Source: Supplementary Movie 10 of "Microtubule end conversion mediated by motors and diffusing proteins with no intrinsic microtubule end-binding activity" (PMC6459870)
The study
The authors use purified proteins, without cells, to study how kinetochore attachment to the side wall of a microtubule becomes attachment to its plus-end. They combine plus-end-directed kinesin motors with microtubule-binding proteins on microbeads, and compare with a mathematical model.

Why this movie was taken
It tests a different transport motor, Kinesin-1, in place of the mitotic kinesin CENP-E, paired with the kinetochore complex Ndc80. Beads about 1 µm wide are fixed to the coverslip and coated with GFP-tagged Kinesin-1 and Ndc80 (green). Microtubules stabilised with GMPCPP and labelled with HiLyte647 (red) float freely in buffer with ATP and can bind the beads. Single field, red and green merged, epifluorescence, 32 °C. In this assay images were generally taken every 4 s for up to 30 min; the interval for this movie is not stated separately. Playback is given as 65 times real speed; no clock is visible in the frames shown. Scale bar 3 µm. The last frame supplied looks corrupted.

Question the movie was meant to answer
How do microtubules behave on beads carrying Kinesin-1 and Ndc80, including when a microtubule end is at the bead?

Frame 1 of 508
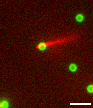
Each fixed bead is a stripped-down kinetochore surface, carrying a motor, GFP-tagged Kinesin-1, and a passive microtubule binder, Ndc80. Kinesin-1 uses ATP to step toward the plus-end. Because the bead is immobile, a captured microtubule should slide past it with its minus-end leading until its plus-end reaches the bead. Ndc80 grips the wall through weak, multiple contacts and has no directed motility of its own, so it could act as a drag during sliding and possibly as a tether afterwards. GMPCPP keeps the tubulin from appreciably growing or shortening, so any change in the lengths on either side of the bead should report transport or diffusion. The test is whether the plus-end, once delivered, is held or lost.

At present one microtubule is attached to the central bead by its wall: it crosses the bead's upper part, with a short tip, roughly half a micrometre, protruding on one side and about 5 µm on the other. The long arm blurs and dims away from the bead, probably because its free part swings or tilts out of focus while the bead holds it at one place. Two nearby beads carry the GFP-motor but no evident microtubule. Polarity cannot be read from one frame; if Kinesin-1 is driving, the end that draws in to the bead will be the plus-end.

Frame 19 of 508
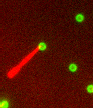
Kinesin-1 has carried the microtubule to its end, and the attachment has changed from wall to tip. As the short arm lengthened, the long arm drew in, disappearing at the bead between frames 13 and 16. Total length stayed near 6 µm, so this is transport of a stable polymer rather than tubulin gain or loss. By motor directionality, the end now at the bead is the plus-end. Sliding was one-way and fairly steady, about 0.4 µm per frame; if frames are 4 s apart, that is roughly 0.1 µm/s, well below unloaded Kinesin-1 speeds, perhaps because Ndc80 adds drag.

The plus-end has not run off: at frame 19 it is still at the bead's rim, while the microtubule has pivoted and its far end is broad, probably from swinging or tilting out of focus. Loss of the second wall contact would free it to rotate. Ndc80 is the likely tether, but lingering motors could also hold it this briefly. Another microtubule appeared near the bead midway and was gone by the next view, without binding.

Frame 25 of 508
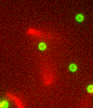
The plus-end attachment has failed. The microtubule still pivoted at the bead's rim in frame 20, but by frame 21 its near end is clear of the bead by almost a bead's width, and it is farther off in frame 22. It kept its length and moved sideways as a whole, as expected of a freed polymer carried by diffusion or slight flow rather than one pulled by motors.

The end was held for only about 5 to 8 frames, or 20 to 30 s if frames are 4 s apart. The bead kept its GFP-motor coat, so loss of the motor layer does not explain the release. More likely, only a few molecules could reach the lattice at the tip: Kinesin-1 runs out of track there, and Ndc80's weak contacts can all let go at once. One event cannot give a typical lifetime.

From frame 23 blurred microtubules pass at changing positions, and the released one can no longer be identified. None stays on the central bead.

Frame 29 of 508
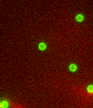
The central bead is waiting for a new microtubule: after losing the plus-end, it has captured nothing. The microtubules near it at frame 25 were gone by frame 26, and only defocused glows followed, one between the central bead and its neighbour at frame 27 and a fainter one at frame 28. Such one-frame visits fit free polymers diffusing in and out of the focal plane, with no pause or directed sliding to suggest motor engagement.

The GFP-Kinesin-1 coat still rings the bead, so loss of motor from the surface is unlikely to explain the lack of capture. Probably a wall must come within molecular reach of the coat, and that is rare. It also suggests that a released end is not readily recaptured once it diffuses away.

The two beads at the field's edges keep tubulin signal on or beside them, and a haze brightens next to one at frame 29. They may hold microtubules whose free parts swing out of focus, but no attachment can be resolved.

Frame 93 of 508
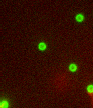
Kinesin-1 on the neighbouring bead carries a microtubule from wall to end within about three frames, and the coat soon loses that end. At frame 81 a polymer of about 6.5 µm crosses this bead with only a short tip on one side; by frame 82 it has moved about 2.6 µm along its own axis, and by frame 83 its trailing end sits at the rim. At 4 s per frame this is about 0.6 µm/s, several times faster than the first run, so Ndc80 need not always slow the motor that much. The end, presumably the plus-end, pivots at the rim for four or five frames and is gone by frame 88. The same bead holds one end of a shorter polymer, about 2 µm long, in frames 64 to 67, swings through a wide angle with it, and loses it too.

The bead at the nearby field edge gives a longer contact. A microtubule arm about 7 µm long reaches from it past the neighbouring bead at frame 31, swings in and out of focus, and shows again at frame 40; from frame 41 tubulin lies only on the other side and stays there to frame 93. This may be a wall attachment that became an end attachment, but part of the bead is out of view and it may not be one microtubule throughout.

The far bead holds a one-sided arm briefly around frames 77 to 80. The central bead stays empty, as polymers only pass nearby.

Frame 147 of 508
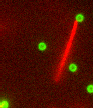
Kinesin-1 repeatedly turns wall attachments into end attachments on three beads, and each delivered end is held only for a few frames. The neighbouring bead first keeps a short polymer at its rim from frame 95 to 100. It then meets a microtubule of about 8 µm: from frame 110 the polymer slides along the coat by about 2 µm per frame, its trailing end sits at the rim in frames 112 to 114, and by frame 115 it is free.

That polymer, or one of the same length, is across the central bead by frame 117 and slides there at 1 to 1.4 µm per frame. Its trailing end is at the rim in frames 121 and 122 and is gone by frame 123. A short second tubulin signal on this bead accompanies it and disappears too. A released microtubule can thus be recaptured if it drifts within reach of another coat.

From frame 140 the far bead transports a microtubule across its wall, one way, by 1.1 to 1.7 µm per frame (about 0.3 to 0.4 µm/s at 4 s). The trailing arm shrinks until, at frame 146, its end is at the rim and the whole polymer, about 9 µm, hangs from it. By motor directionality that end is the plus-end. It is still held at frame 147, while its free arm blurs, as if pivoting on a tether, close to the neighbouring bead.

The edge bead that held tubulin earlier loses it at about frame 95.

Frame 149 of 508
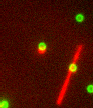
A microtubule is handed from one bead to another and changes from end to wall attachment. The end held at the far bead's rim lets go by frame 148, when the polymer already crosses the neighbouring bead, which lay beside its free arm. Its length stays near 9 µm, which suggests the same microtubule. Its distal arm was probably swinging within reach of that second coat.

Between frames 148 and 149 the arm nearer the old bead shortens from about 5.5 to 3 µm while the opposite arm lengthens equally, as expected of Kinesin-1 sliding. At 4 s per frame this is about 0.65 µm/s, the upper end of the speeds so far, though one step cannot exclude diffusion along the lattice. The end that trails here is the same one that trailed on the far bead, so both coats move this polymer in one direction, as its fixed polarity would require, and the trailing end is presumably the plus-end.

The central bead gains a short, blurred tubulin signal, perhaps a steeply tilted microtubule; its attachment is unclear.

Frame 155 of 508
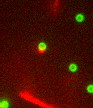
Kinesin-1 finishes carrying the handed-over microtubule to its end, and the bead then holds that end only briefly. The trailing arm shortens from about 3 to 1 µm by frame 150 and is gone by frame 151, while the rest extends away from the bead. With the previous step, this makes successive moves in one direction, which favours motor transport over lattice diffusion. At 4 s per frame the speed is about 0.45 to 0.65 µm/s, so Ndc80 need not slow the motor as much as the first run suggested.

The trailing end, presumably the plus-end, stays at the rim through frame 154. Its free arm dims, probably tilting out of focus on a flexible tether of Ndc80, residual motors or both. By frame 155 the bead is bare: a hold of about four frames, again short.

The central bead keeps its short tubulin signal on the same side throughout, supporting a real, longer-lived attachment, though wall or end is unresolved. Another microtubule sweeps past below without visibly binding an interior bead.

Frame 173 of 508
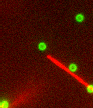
Attachments keep turning over at every bead, and some outlast the first end holds. The central bead keeps its short tubulin signal through frame 166 and is bare at frame 167. Counted from frame 149 that is about 18 frames, or over a minute at 4 s per frame. The signal stayed compact, fitting a steeply tilted microtubule, so wall or end contact remains unknown.

The edge bead beyond the neighbouring bead rapidly transports a microtubule: its leading tip is at the rim at frame 157, arms lie on both sides at frame 158, and the polymer has moved on by about 2.7 µm one frame later, leaving only a short trailing arm. By frame 161 it is gone, so its trailing end was held for no more than about a frame. The far bead shows a faint one-sided arm only at frame 164.

From frame 169 the same edge bead holds another arm, blurred at frame 170 and sharp from frame 171, where it lies against the neighbouring bead's coat. Its leading tip then advances by 0.6 and 0.9 µm per frame, away from the edge bead, so motors on one or both coats are already sliding it; by frame 173 about 7.5 µm is in view. The opposite edge bead holds a blurred, probably swinging arm from frame 165 onward.

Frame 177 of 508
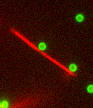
Kinesin-1 passes a microtubule along a row of beads, so one polymer is pulled at several coats at once. From frame 173 its leading tip advances every frame, touches the central bead's rim at frame 174 and has passed it by frame 175. Meanwhile the trailing end emerges from the edge bead, reaching its rim at frame 176. By frame 177 that end is off and lies just short of passing the neighbouring bead. The full length is about 11 µm; the earlier 7.5 µm was only the part in view.

One-way motion of a constant-length polymer fits motor transport, with the trailing end the plus-end. Steps grow from about 0.9 to 2.2 µm per frame (0.2 to 0.55 µm/s at 4 s), perhaps because drag at the edge bead fell or because a third coat joined in. Motors on the other beads probably pulled the end away, so this release says little about unloaded tethering.

A second, short or tilted polymer visits the neighbouring bead at frames 175 and 176, leaving only haze. The opposite edge bead keeps its swinging arm.

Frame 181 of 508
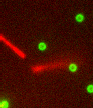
Kinesin-1 on the central bead draws the handed-along microtubule almost to its trailing end, and that end is then lost without any visible tethered phase. The end clears the neighbouring bead by frame 178, so from then on the central bead is the only visible engine. It still moves the polymer by 1.9, 1.7 and then 1.6 µm per frame (about 0.47 falling to 0.39 µm/s at 4 s). One coat therefore suffices, and shedding the neighbouring bead slowed the polymer slightly rather than speeding it, which weakens my suggestion that the other beads' drag set the speed. At frame 180 less than 1 µm remains beyond the bead. By frame 181 the whole microtubule lies sideways, over 2 µm away, so any plus-end hold lasted under one frame.

The opposite edge bead loses its swinging arm after about 16 frames; at frame 180 that arm came into focus, at least 8 µm long. A blurred polymer lying toward the neighbouring bead at frame 181 may be this one adrift; contact there is unclear. Between frames 178 and 180 a tiny tubulin spot shifts around that bead's rim, perhaps a tethered fragment.

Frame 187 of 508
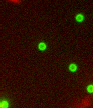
Kinesin-1 and Ndc80 hold no resolvable microtubule on any interior bead now; the coats are waiting for new captures. The released microtubule drifts out of the field. Its near end moves about 1 to 4 µm per frame, first away from the central bead roughly along its own length, then sideways across the field, and back by frame 186. These changes of direction and uneven steps contrast with the one-way sliding before release, and fit thermal diffusion with perhaps a weak flow. Nothing pulls it back, so a lost end seems to leave the motors' reach within a few seconds.

The blurred polymer beside the neighbouring bead is gone by frame 182, so any contact was too brief to be a lasting attachment. Defocused tubulin then passes near the far bead (frames 182 to 184), faintly beside the central bead at frame 184, and below the near edge bead at frames 186 and 187. None persists, although all the coats keep their GFP-Kinesin-1.

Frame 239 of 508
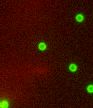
Kinesin-1 on the central bead pulls two microtubules at once, in different directions, and loses both ends within seconds. After a polymer crosses the coat at frame 196, a second lies beside it, and at frame 199 both cross the bead like an X. By frame 201 each has been drawn past the bead until only one arm is left, on opposite sides. The bead moves each polymer according to that polymer's own polarity, so one coat can serve two tracks at the same time.

The longer arm leaves the field, at least 7 µm from the bead; the shorter, about 5 µm, reaches the neighbouring bead's coat at frames 201 and 202. Its near end stays at the central bead's rim, so this contact did not pull it off. Both arms then swing and blur, as if pivoting on tethered ends, and by frame 206 the bead is bare. Each end, presumably a plus-end, was held for about four or five frames, 16 to 20 s at 4 s per frame.

A tiny tubulin spot shifts around the far bead's rim between frames 188 and 194, and another near the edge bead between frames 199 and 213, perhaps tethered fragments. From about frame 217 only defocused polymers pass. The GFP-motor coats persist, making motor loss an unlikely cause of release.

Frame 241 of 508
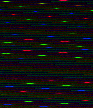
Kinesin-1 and Ndc80 hold no resolvable microtubule on the interior beads at frame 240, the last frame of this field. The faint tubulin glow between the central and neighbouring beads at frame 239 is gone one frame later, as expected of a free polymer leaving focus. The steady signal over the opposite edge bead has been there since frame 1, whatever came or went beside it, so it is not evidence of a bound polymer. In this field motors repeatedly delivered ends, presumably plus-ends, and the followed ends stayed from under one frame to about seven; Ndc80 probably tethers too weakly once this motor runs out of track.

Frame 241 opens a second field of beads. It looks scrambled because its image rows have a different width; with the rows realigned, its lower part shows five GFP-coated beads: a close pair, a lone bead, a corner bead and an edge bead. The edge bead carries a straight microtubule stub of about 1.7 µm beyond its rim; half of this bead is out of view, so wall and end contact cannot be told apart. No other bead is occupied. The time between the two fields is unknown, so nothing can be followed from one to the other.

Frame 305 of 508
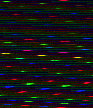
Kinesin-1 in the second field carries one microtubule to its end while pulling another across the same bead. (The view is scrambled by a row-width change; realigned, it is clear.) A free polymer of about 9 µm drifts in at frame 285 and is caught by its wall on the pair bead nearer the edge bead at frame 290. It slides one way by about 0.5 µm per frame (0.12 µm/s at 4 s), until its trailing end is at the rim at frames 303 to 305, presumably the plus-end.

At frame 299 a second microtubule crosses this bead. One of its arms shortens by 1.3 to 1.5 µm per frame (about 0.35 µm/s) and is gone by frame 302, while the first polymer still moves slowly in a different direction. Two speeds on one coat at one time mean that motor quality of the bead alone cannot set the speed; the number of engaged motors and Ndc80 on each polymer probably matters. The second arm remains as a faint, defocused signal.

The edge bead keeps its stub throughout, at least 65 frames or over 4 minutes, swinging by tens of degrees but not sliding away. At frames 303 and 304 its near end shifts to the rim. A lattice bound to active motors should move, so this is probably an end-held or passively tethered fragment, though the bead is half out of view.

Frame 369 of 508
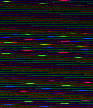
Kinesin-1 and Ndc80 lose one delivered end quickly but probably keep another for minutes. On the pair bead nearer the edge bead, the first microtubule's end lets go at about frame 307, after four or five frames. The second, whose short arm had been drawn in by frame 302, stays as a faint arm anchored at this bead, usually tilted out of focus. It comes into view at frames 334 and 344, about 8 µm long and still reaching to the rim, and is released at frame 346. If it is the same polymer, as its length suggests, its end was held for over 40 frames, nearly 3 minutes at 4 s per frame. It had swung within reach of the edge bead, whose coat may have pulled it off: at frames 346 and 347 it touches that bead instead.

The edge bead's stub leaves the rim at frame 308; compact tubulin sits over the bead from frame 309 to 323, and a stub of about the same length is back from frame 326 to 367, perhaps one fragment standing up and lying down. By frame 369 it is gone.

Short polymers pivot briefly on the lone bead (frames 326 to 334), on the same pair bead (327 to 330) and on the other pair bead (335 to 336 and 368 to 369), as if one end were tethered. Tethering is thus usually brief with this motor, but not always.

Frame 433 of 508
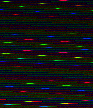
Kinesin-1 delivers one microtubule end to two beads in turn, and this time both hold it for many frames. From frame 380 the lone bead slides a 7 µm polymer by 1.4 to 2.3 µm per frame (about 0.35 to 0.6 µm/s at 4 s). Its trailing end reaches the rim at frame 383 and stays, pivoting, to about frame 394: 12 frames, near 50 s. At frame 395 the swinging arm touches the nearer pair bead, whose motors draw the polymer across by 0.7 to 1.6 µm per frame, so the same end trails again, as fixed polarity requires. That end reaches the second rim at frame 400 and is held until frame 420, about 21 frames or 80 s. The arm keeps its 7 µm length and swings in and out of focus, often over the other pair bead without being caught. By frame 421 it is gone.

The lone bead then handles another polymer, about 7.5 µm, caught by its wall at frame 416. Its end is near the rim by frame 420, slips back past the bead by about 1.3 µm at frame 422, returns, and is lost by frame 425. The backward slip opposes the motor, so it is probably diffusion on weak Ndc80 contacts.

The edge bead holds a short stub from frame 410, with gaps, to 433. The corner bead has an arm from frame 407 onward.

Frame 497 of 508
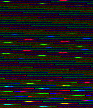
The lone bead's Kinesin-1 delivers another end late in the movie, so the motors are still active. At frame 480 this bead takes hold of a microtubule that had drifted close two frames earlier. From frame 484 one arm shortens steadily by about 0.4 µm per frame (0.1 µm/s at 4 s) while the other runs out of the field, and at about frame 493 the trailing end, presumably the plus-end, reaches the rim. It is still there at frame 497, five frames later, and the arm has swung round, as if on a tether. This run is as slow as the first one in the movie and several times slower than the lone bead's earlier run, so speed varies on one coat, perhaps with how many Ndc80 molecules or idle motors grip the lattice.

The corner bead keeps an arm through the whole interval, sometimes sharp and sometimes blurred as it swings. With its start at frame 407 that is about 90 frames, or 6 minutes, the longest continuous contact here. Part of this bead lies outside the field, so wall, end or more than one polymer cannot be told apart.

The edge bead loses its stub after frame 433. Short polymers touch it (frames 464 to 465, 474 to 476) and the pair bead nearer to it (450 to 452, 455 to 458), and leave within a few frames.

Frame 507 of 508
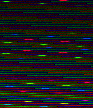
The lone bead loses its microtubule end again after a short hold. The end delivered at about frame 493 is still at the rim at frame 499 and gone at frame 500: about seven frames, or 30 s at 4 s per frame. The bead keeps its GFP-Kinesin-1 coat, so loss of the motor layer does not explain the release, and nothing else is seen touching the polymer.

The corner bead's arm swings toward the field's interior and blurs; it is still visible at frame 505, and by frame 507 only diffuse tubulin surrounds the bead, so whether it has been released is unclear. It had lasted close to 100 frames, far longer than the followed end holds, but its attachment type was never in view. A small polymer passes the edge bead at frame 499 without staying, and blurred microtubules cross the field at frames 503 to 505. Both pair beads stay empty.

Free microtubules and coated beads are therefore still present at the end, and capture, transport and release have gone on throughout. Across the two fields most followed ends were lost within about seven frames, with a few held for tens of seconds to minutes.

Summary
Kinesin-1 on each fixed bead steps toward the plus-end, so a wall-bound microtubule slides past the bead with its plus-end trailing. Ndc80 adds weak, passive lattice contacts. GMPCPP keeps polymer length stable, so changing arm lengths report movement. Times assume 4 s per frame. The movie joins two fields; frames 241 to 508 look scrambled because their image rows have a different width, but realigned they show a second set of beads. In the first field, the central bead drew a 6 µm microtubule to its end at about 0.1 µm/s and held the end for about seven frames (frames 1 to 20). Other ends were delivered at 0.3 to 0.65 µm/s and lost within about five frames (frames 81 to 87, 110 to 114, 117 to 122, 140 to 147, 148 to 154). An 11 µm microtubule passed along a row of beads and was lost within a frame (173 to 181), and the central bead pulled two microtubules at once (199 to 205). In the second field, delivered ends were held for about five frames (303 to 307), 12 (383 to 394), 21 (400 to 420) and seven (493 to 499), and one probably for over 40 (302 to 345).

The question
Beads carrying Kinesin-1 and Ndc80 capture microtubule walls and transport them one way until an end reaches the bead. Wall attachment can therefore become end attachment, and the end may pivot at the rim, but it is usually lost within about seven frames, or 30 s. Retention is possible but poor: two followed ends lasted about 50 and 80 s, and one probable case nearly 3 minutes, so loss is a strong tendency rather than a rule. The GFP-motor coat stays on the beads, so motor loss does not explain release. The plus-end identity is inferred from motor direction, since polarity was not marked. In the companion movie with CENP-E and Ndc80, arms stay on some beads in views spanning more than 100 frames, which fits better retention with that motor, but the conditions were not matched here. Without Kinesin-1-only beads, Ndc80's own contribution remains untested.

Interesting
First, microtubules pass between beads (frames 147 to 149, 171 to 178, 395). A swinging arm may find a second coat, whose motors could pull the end off the first. Passage is fairly sure; forced detachment is a guess. It would also make some end holds look shorter than they would be on isolated beads. Comparing end lifetimes on isolated and neighbouring beads would test it.

Second, sliding speed differed several-fold, from about 0.1 to 0.65 µm/s, even on one bead at one time: about 0.12 and 0.35 µm/s for two crossing microtubules (frames 299 to 301). The difference is fairly sure and argues against a fixed property of each bead. The number of engaged Ndc80 molecules or idle motors on each polymer may set it. Titrating Ndc80 and motor density separately, with recorded frame intervals, would test it.

Third, end holds ranged from under one frame to probably minutes. The number of molecules reaching the tip, or the angle of arrival, may decide this. The range is fairly sure for the followed ends, its cause is not. A few contacts lasted longer still, such as about 100 frames at the corner bead, but that bead was partly out of view. Polarity-marked microtubules, faster imaging, many isolated beads and Kinesin-1-only controls would test it.

